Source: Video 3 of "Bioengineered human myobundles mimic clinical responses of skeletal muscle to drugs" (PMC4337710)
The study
The authors grow primary human muscle precursor cells, expanded from donor biopsies or bought commercially, in a fibrin/Matrigel gel to make three-dimensional muscle bundles, and test their structure, contraction, calcium handling and drug responses.

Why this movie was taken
It is part of the calcium-handling tests. Before the bundles were made, the cells were transduced by lentivirus with the calcium indicator GCaMP6 (brighter when calcium rises), driven by the muscle-specific promoter MHCK7. The live bundle sits in a heated bath of Tyrode's solution with electrodes and is stimulated electrically at 1 Hz (twitch) and 10 Hz (tetanus). No drug is mentioned for this movie; the donor and the age of the bundle are not stated. Single greyscale fluorescence view with black borders, after an opening title card. Stated field of view 500 × 500 µm; real time, 36 s in total. No clock or scale bar is visible in the first and last frames.

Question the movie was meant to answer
Does the GCaMP6 signal in the bundle change during electrical stimulation, and does it differ between the two frequencies?

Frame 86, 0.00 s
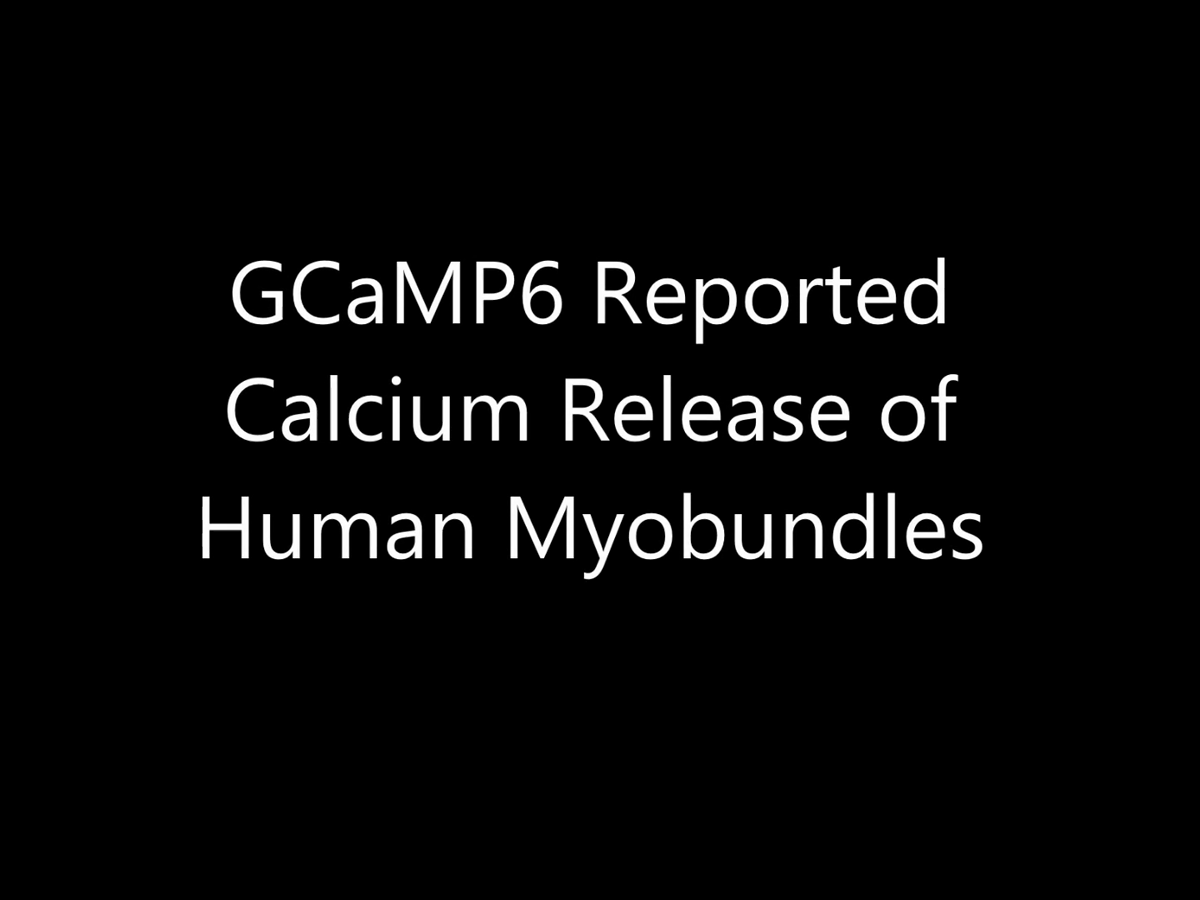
The system is an engineered human skeletal muscle bundle: donor muscle precursors cast in fibrin/Matrigel, where such cells typically fuse into aligned, multinucleated myotubes. In skeletal muscle generally, an electrical pulse depolarises the surface membrane. Voltage-sensing Cav1.1 channels then open ryanodine receptors (RyR1) on the sarcoplasmic reticulum, and the stored calcium that escapes binds troponin C and lets myosin pull on actin. SERCA pumps return the calcium to the store, ending the twitch.

GCaMP6 brightens when calcium binds its calmodulin domain, and the MHCK7 promoter should restrict it to differentiating muscle cells, so undifferentiated or non-muscle cells in the gel should stay largely dark. The test is whether field pulses raise calcium, and whether rate matters. At 1 Hz the pumps have about a second to clear each release, so separate transients are expected; at 10 Hz only 100 ms separates pulses, so releases should overlap into a sustained rise, the basis of tetanus. GCaMP6's own slow calcium unbinding could add to that fusion.

The bundle's state is still unknown: this frame is only a title card, with no tissue or GCaMP6 signal in view. Its words "calcium release" are the authors' interpretation, and resting calcium cannot be judged yet.

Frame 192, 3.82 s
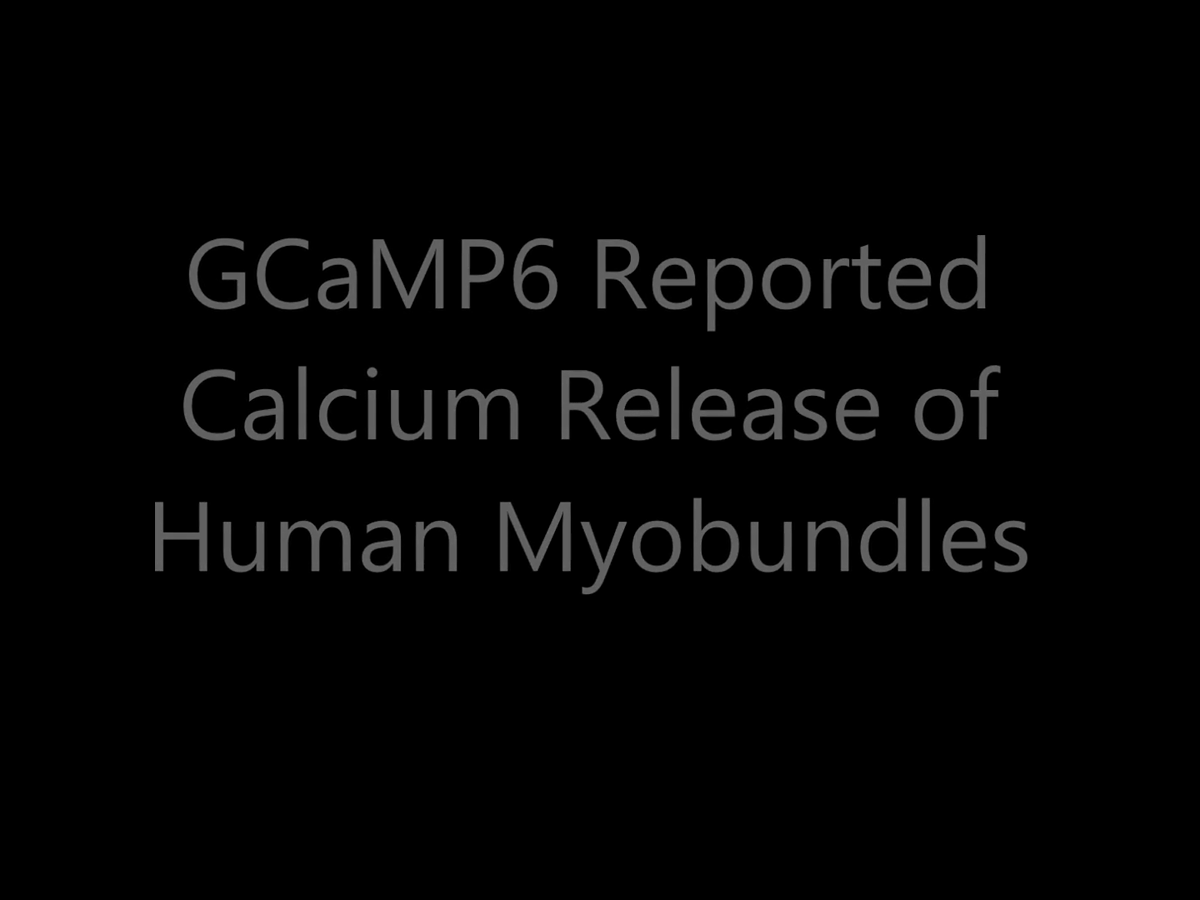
The bundle has still not come into view, so nothing can be said yet about its calcium. The first 3.8 s hold only the title card, and its fading after about 3 s is an edit, not a fall in GCaMP6 signal.

What matters next is the muscle's resting state, because GCaMP6 reports change against a baseline. In resting skeletal muscle generally, SERCA pumping and closed RyR1 channels hold cytosolic calcium near 50–100 nM, where GCaMP6 is dim but often still visible. Myotubes that look dim and steady before pacing would fit a quiet, well-filled store. Flickering without pulses would suggest spontaneous release, which is known from immature cultured myotubes. Uneven brightness between fibres would be harder to read, since lentiviral delivery probably gives each myotube a different amount of indicator.

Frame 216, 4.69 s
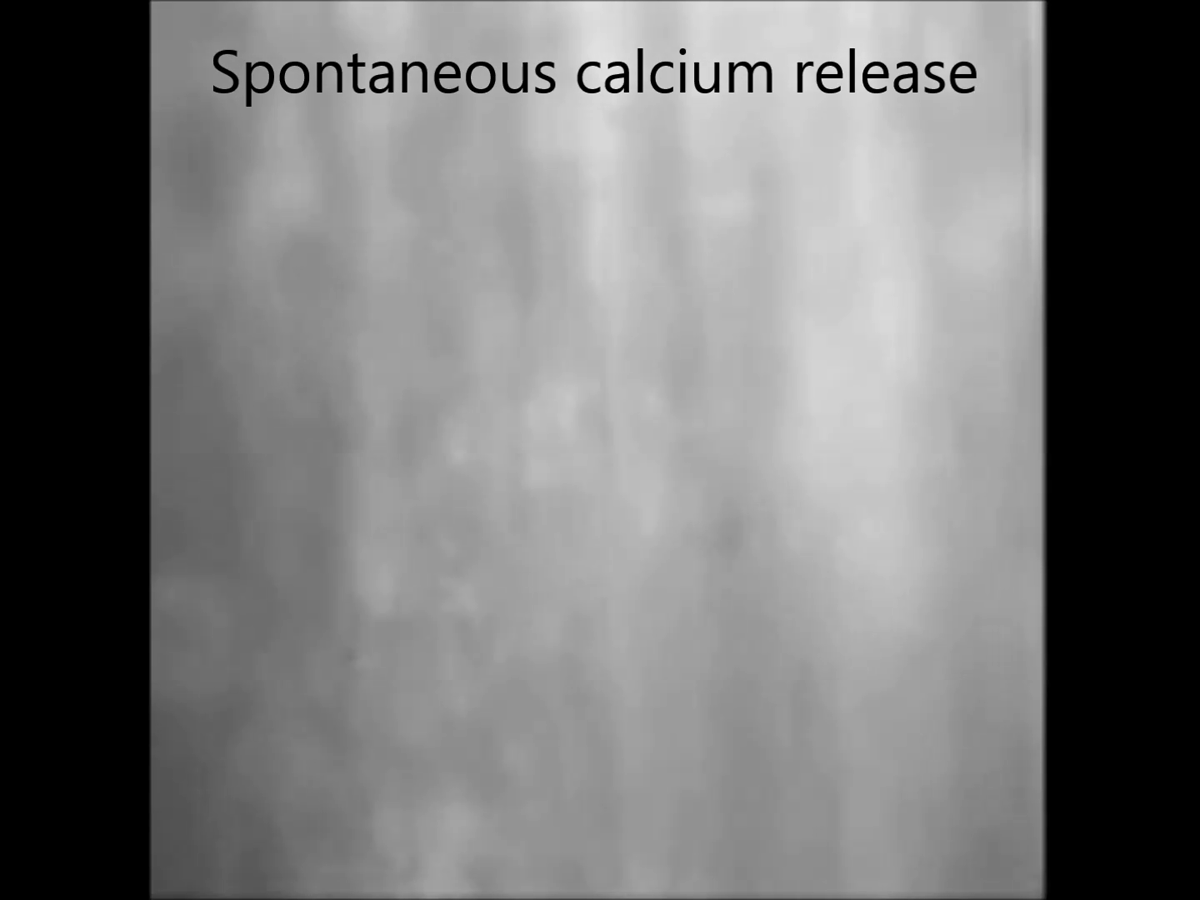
The muscle bundle is now in view, from about 4.5 s, but its calcium cannot yet be said to be changing. GCaMP6 signal lies in long parallel streaks, fitting aligned myotubes that have switched on the MHCK7 promoter; the blur and haze are expected from cells at several depths in a thick tissue.

In the first 0.14 s the whole view dims by about a tenth. The dimmest tissue loses proportionally most and the bright streaks least, the opposite of what release and reuptake in those myotubes should give, so this is more likely an effect of the start of the clip than SERCA clearing a release.

The caption calls this stretch spontaneous, so any real calcium events should come without pulses. They should rise and fall repeatedly and be confined to single myotubes, since mature skeletal fibres are electrically separate. The streaks that stay bright cannot yet be read as high calcium rather than more indicator.

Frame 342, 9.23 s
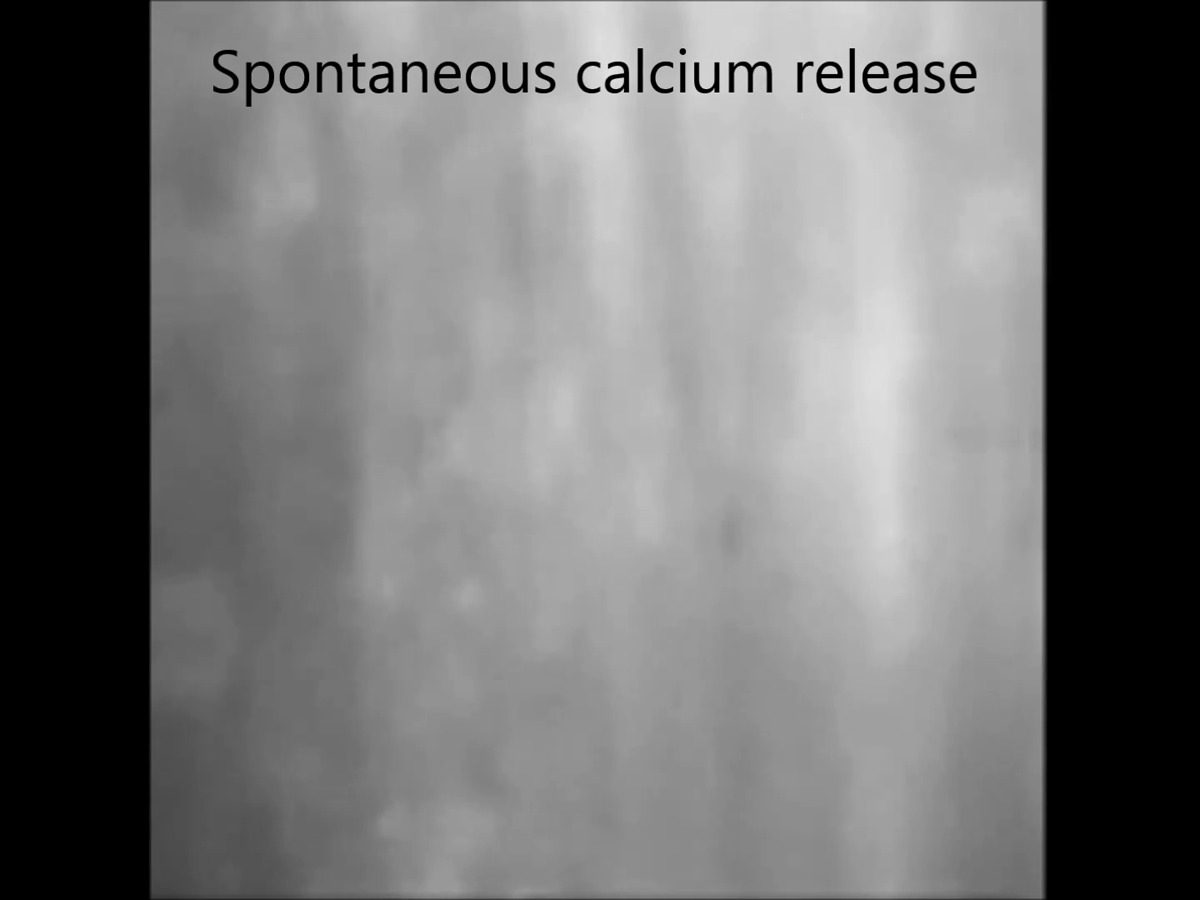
Individual myotubes are releasing calcium spontaneously, each with its own rhythm. A slender myotube on the dimmer side flares at 5.66, 6.67, 7.68 and 8.77 s, about once a second. A strip in the broad group beside the centre flares about every 0.5 s throughout. The central myotube flares brightly at 5.4 s, while that group stays dim, and then less regularly. Each flare lasts only about 0.2–0.3 s at half height, so SERCA and other buffers clear it quickly and the store is ready again within half a second to a second.

Each flare lights the several hundred micrometres of fibre in view within about 0.07 s. A calcium wave passed along by the stores alone, typically around 0.1 mm/s, would take seconds, so a spontaneous action potential opening Cav1.1 and then RyR1 is much likelier; rat myotubes are known to fire such action potentials in culture (PMC5095645).

The different periods argue against an exposure effect and against any shared drive, as expected if fused myotubes are electrically separate. Pacing must therefore impose synchrony on an already active baseline.

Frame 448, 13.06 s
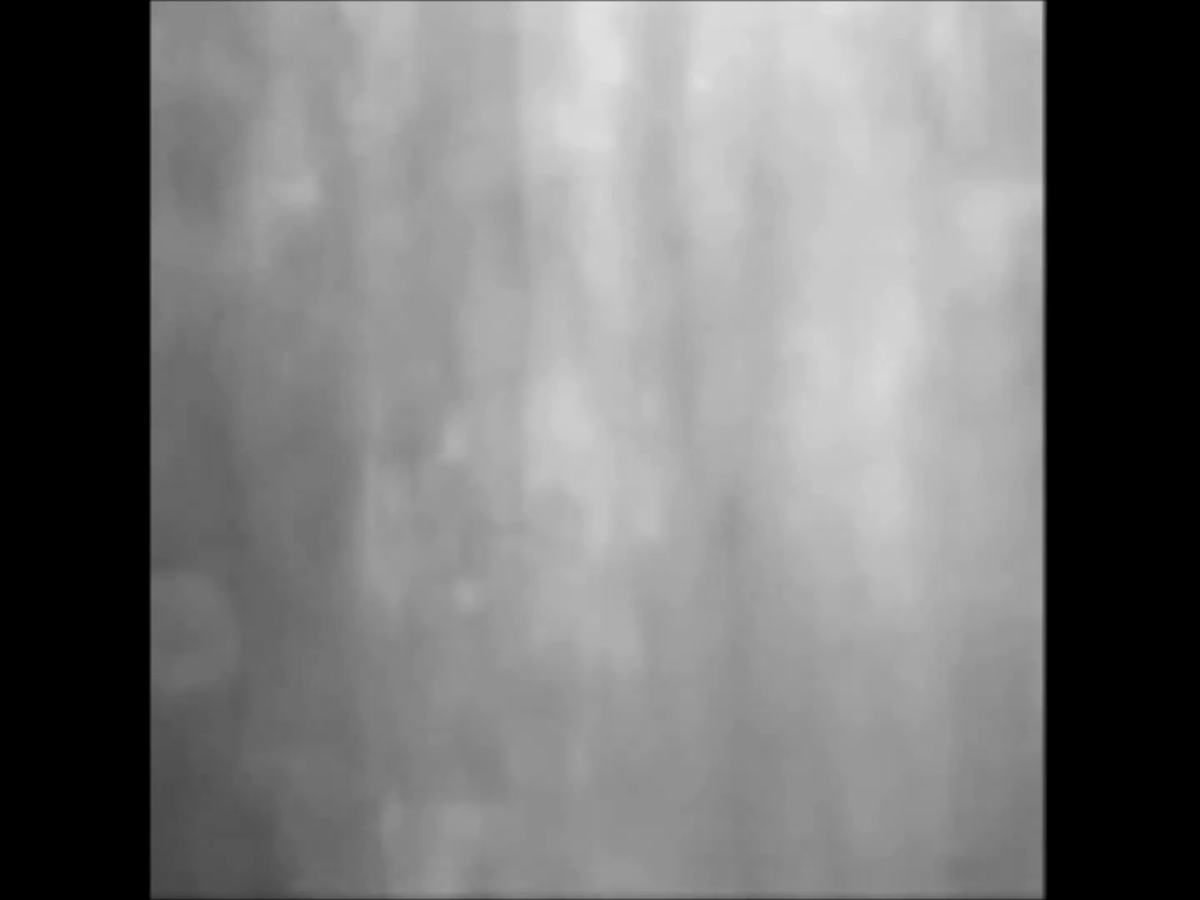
Myotubes keep releasing calcium on their own schedules, and each holds a steady beat. The strip in the broad group flares at 9.34, 9.92, 10.35, 10.79, 11.29, 11.72, 12.16 and 12.66 s, so its store refills enough within about half a second to release again. The slender myotube on the dimmer side keeps its slower beat of about one second, at 9.78, 10.79, 11.87 and 12.81 s. The central myotube flares strongly at 10.35 and 11.07 s and then roughly every 0.7–0.8 s. Each flare again appears along the whole visible fibre at once, which favours a spontaneous action potential.

Around 11.8 s all three are bright together. Because their periods differ, they drift in and out of step, so this is probably chance overlap rather than coupling.

The caption goes by about 12.4 s, but the view is continuous and the flares carry on; the dim look at 12.41 s is a shared gap between beats. The mild, diffuse brightening at 13.06 s fits the strip's next beat, with no tissue-wide response to call pacing.

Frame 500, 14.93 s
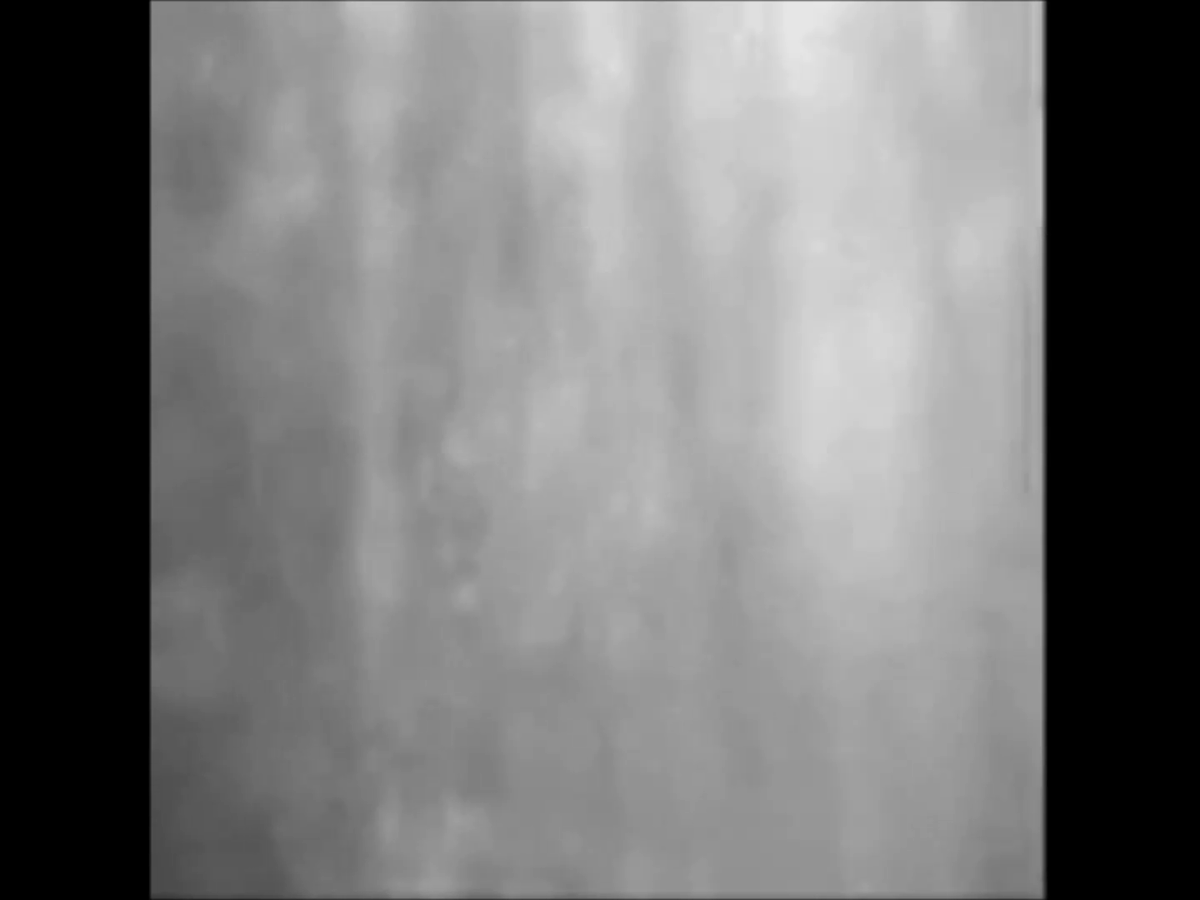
Myotubes are still releasing calcium out of step, each at its own rate. The strip in the broad group flares at 13.17, 13.67, 14.18 and 14.54 s, about twice a second. The central myotube flares at 13.24, 13.96 and 14.68 s, about every 0.7 s. The slender myotube on the dimmer side flares at about 13.9 and 14.8 s, about once a second.

The slender myotube's period alone resembles 1 Hz pacing. It has kept that beat since the tissue appeared, though, and its neighbours fire faster and at drifting phases, so a shared field pulse is unlikely and independent firing remains the better reading. Why periods differ is not shown; resting potential or sodium- and potassium-channel density probably varies between immature myotubes.

Flares still fade within about 0.3 s, so SERCA and other calcium buffers clear each release well before the next. The tissue does not move measurably through 14.93 s, which suggests these single-fibre releases are too few or too weak to shorten the bundle visibly here.

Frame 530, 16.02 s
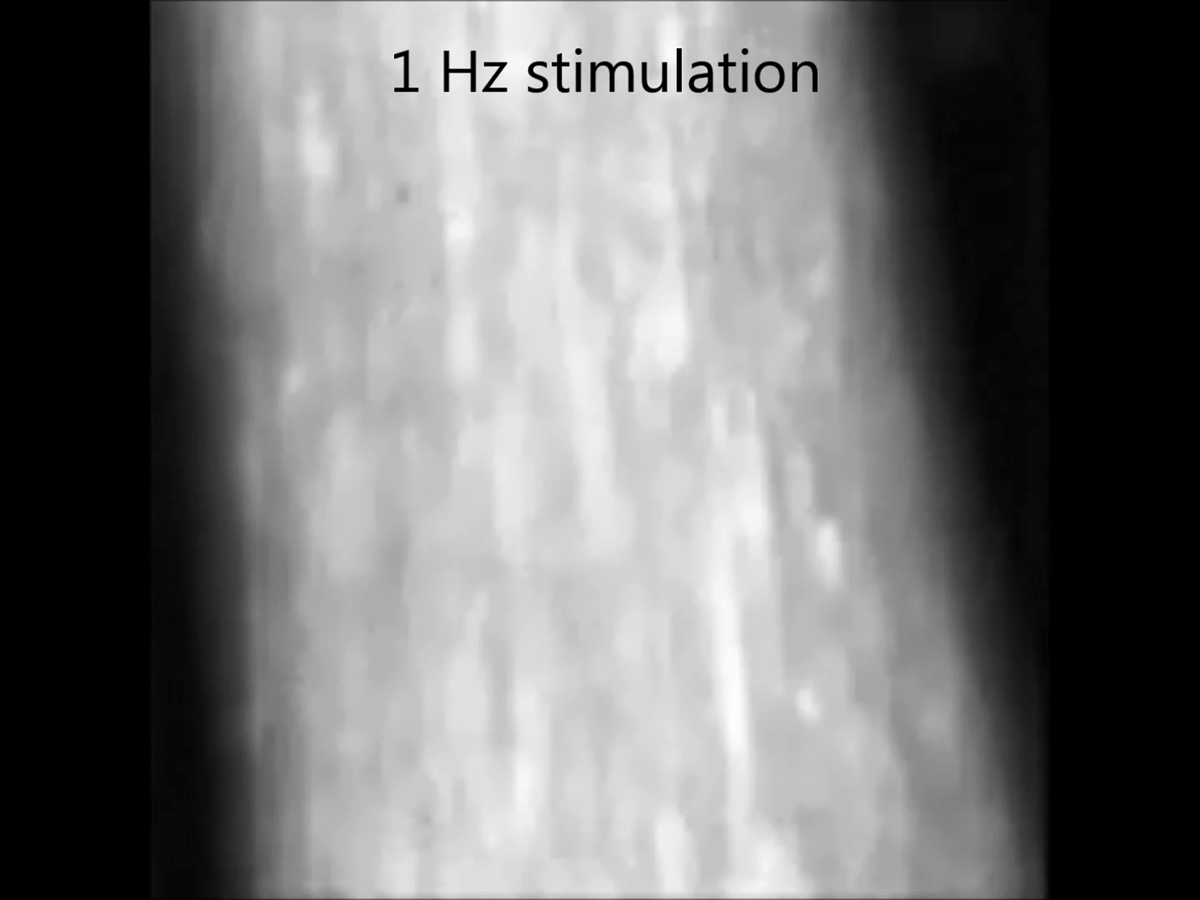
The bundle now releases calcium as one tissue, as expected when a field pulse depolarises many myotubes together. The view changes to a different recording at about 15.0 s, so brightness cannot be compared across it. Under the 1 Hz caption, GCaMP6 falls until about 15.5 s, probably the tail of an earlier release, then floods nearly the whole width between 15.55 and 15.62 s. A rise within about 0.07 s fits near-simultaneous Cav1.1-triggered RyR1 opening, unlike the staggered flares before. Saturation hides the true peak and any lag between fibres.

Individual fibres are distinguishable again by 16.02 s, still above the pre-release level, so clearance is slower than release: SERCA uptake and GCaMP6 unbinding both probably contribute. The margins recover from saturation first, perhaps simply because the tissue is thinner there. Small landmarks are shifted along the fibre axis by more than 10 µm at 15.84 s and move partly back by 16.02 s, as expected of a twitch.

One transient cannot yet establish a 1 Hz rhythm.

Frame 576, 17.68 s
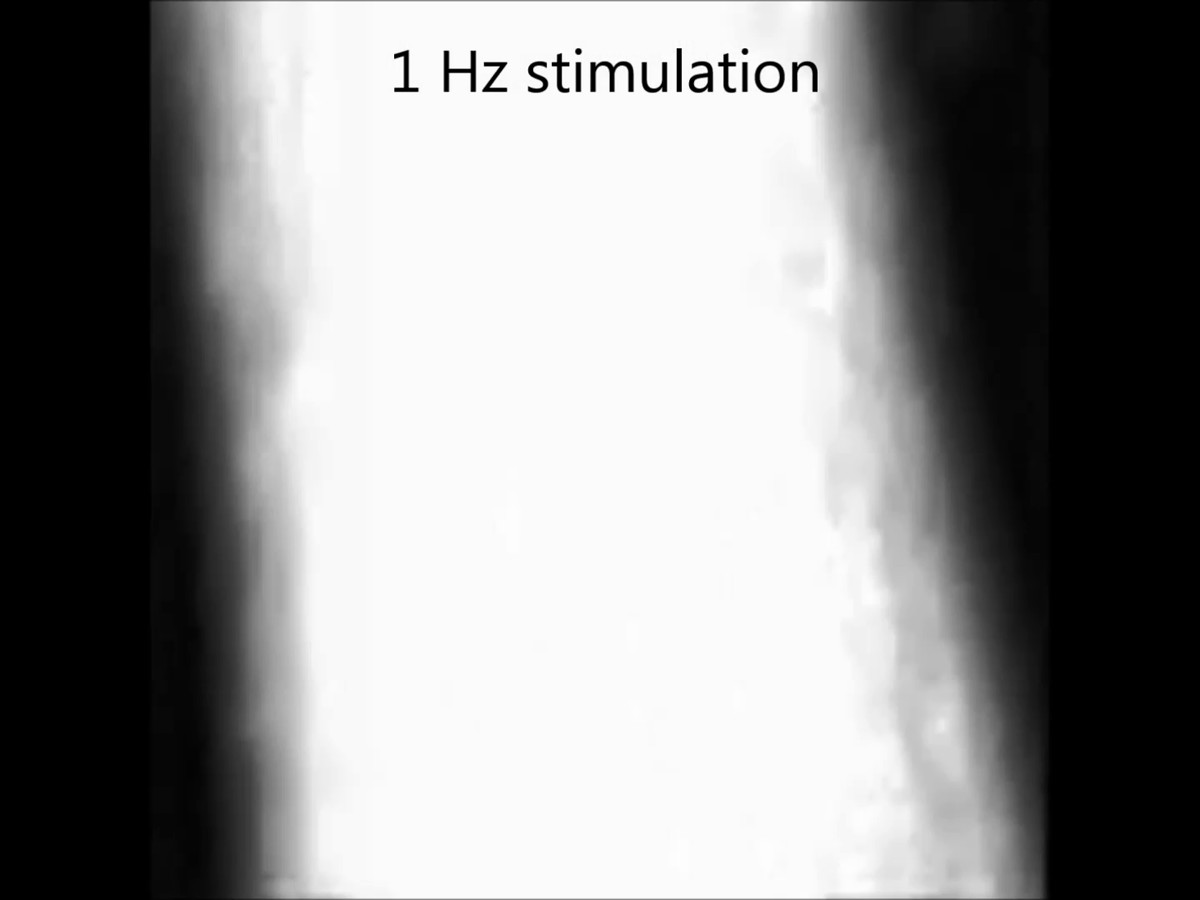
The myotubes now follow the 1 Hz pulses: each tissue-wide calcium release is cleared before the next begins. After the first transient, GCaMP6 keeps falling through 16.30 s to a low level at 16.56 s. The bundle floods again from 16.63 s, is nearly back down by 17.13 s, stays low at 17.39 s and floods a third time by 17.68 s. These onsets are about 1.05 s apart, strengthening the case for pulse-driven Cav1.1–RyR1 release.

The similar low level between pulses suggests that SERCA and calcium buffers keep up, so releases do not sum at this rate. Saturation prevents any comparison of peak heights.

Pacing does not silence independent activity. A slender strip nearer one margin brightens at about 16.4 s and again at 17.4 s, each about 0.8 s after a pulse, and two short strips near the centre brighten at 16.56 s, while most neighbours stay dim. Tissue landmarks have stopped moving by about 0.5 s after each pulse, so movement through focus is an unlikely cause and spontaneous release fits better.

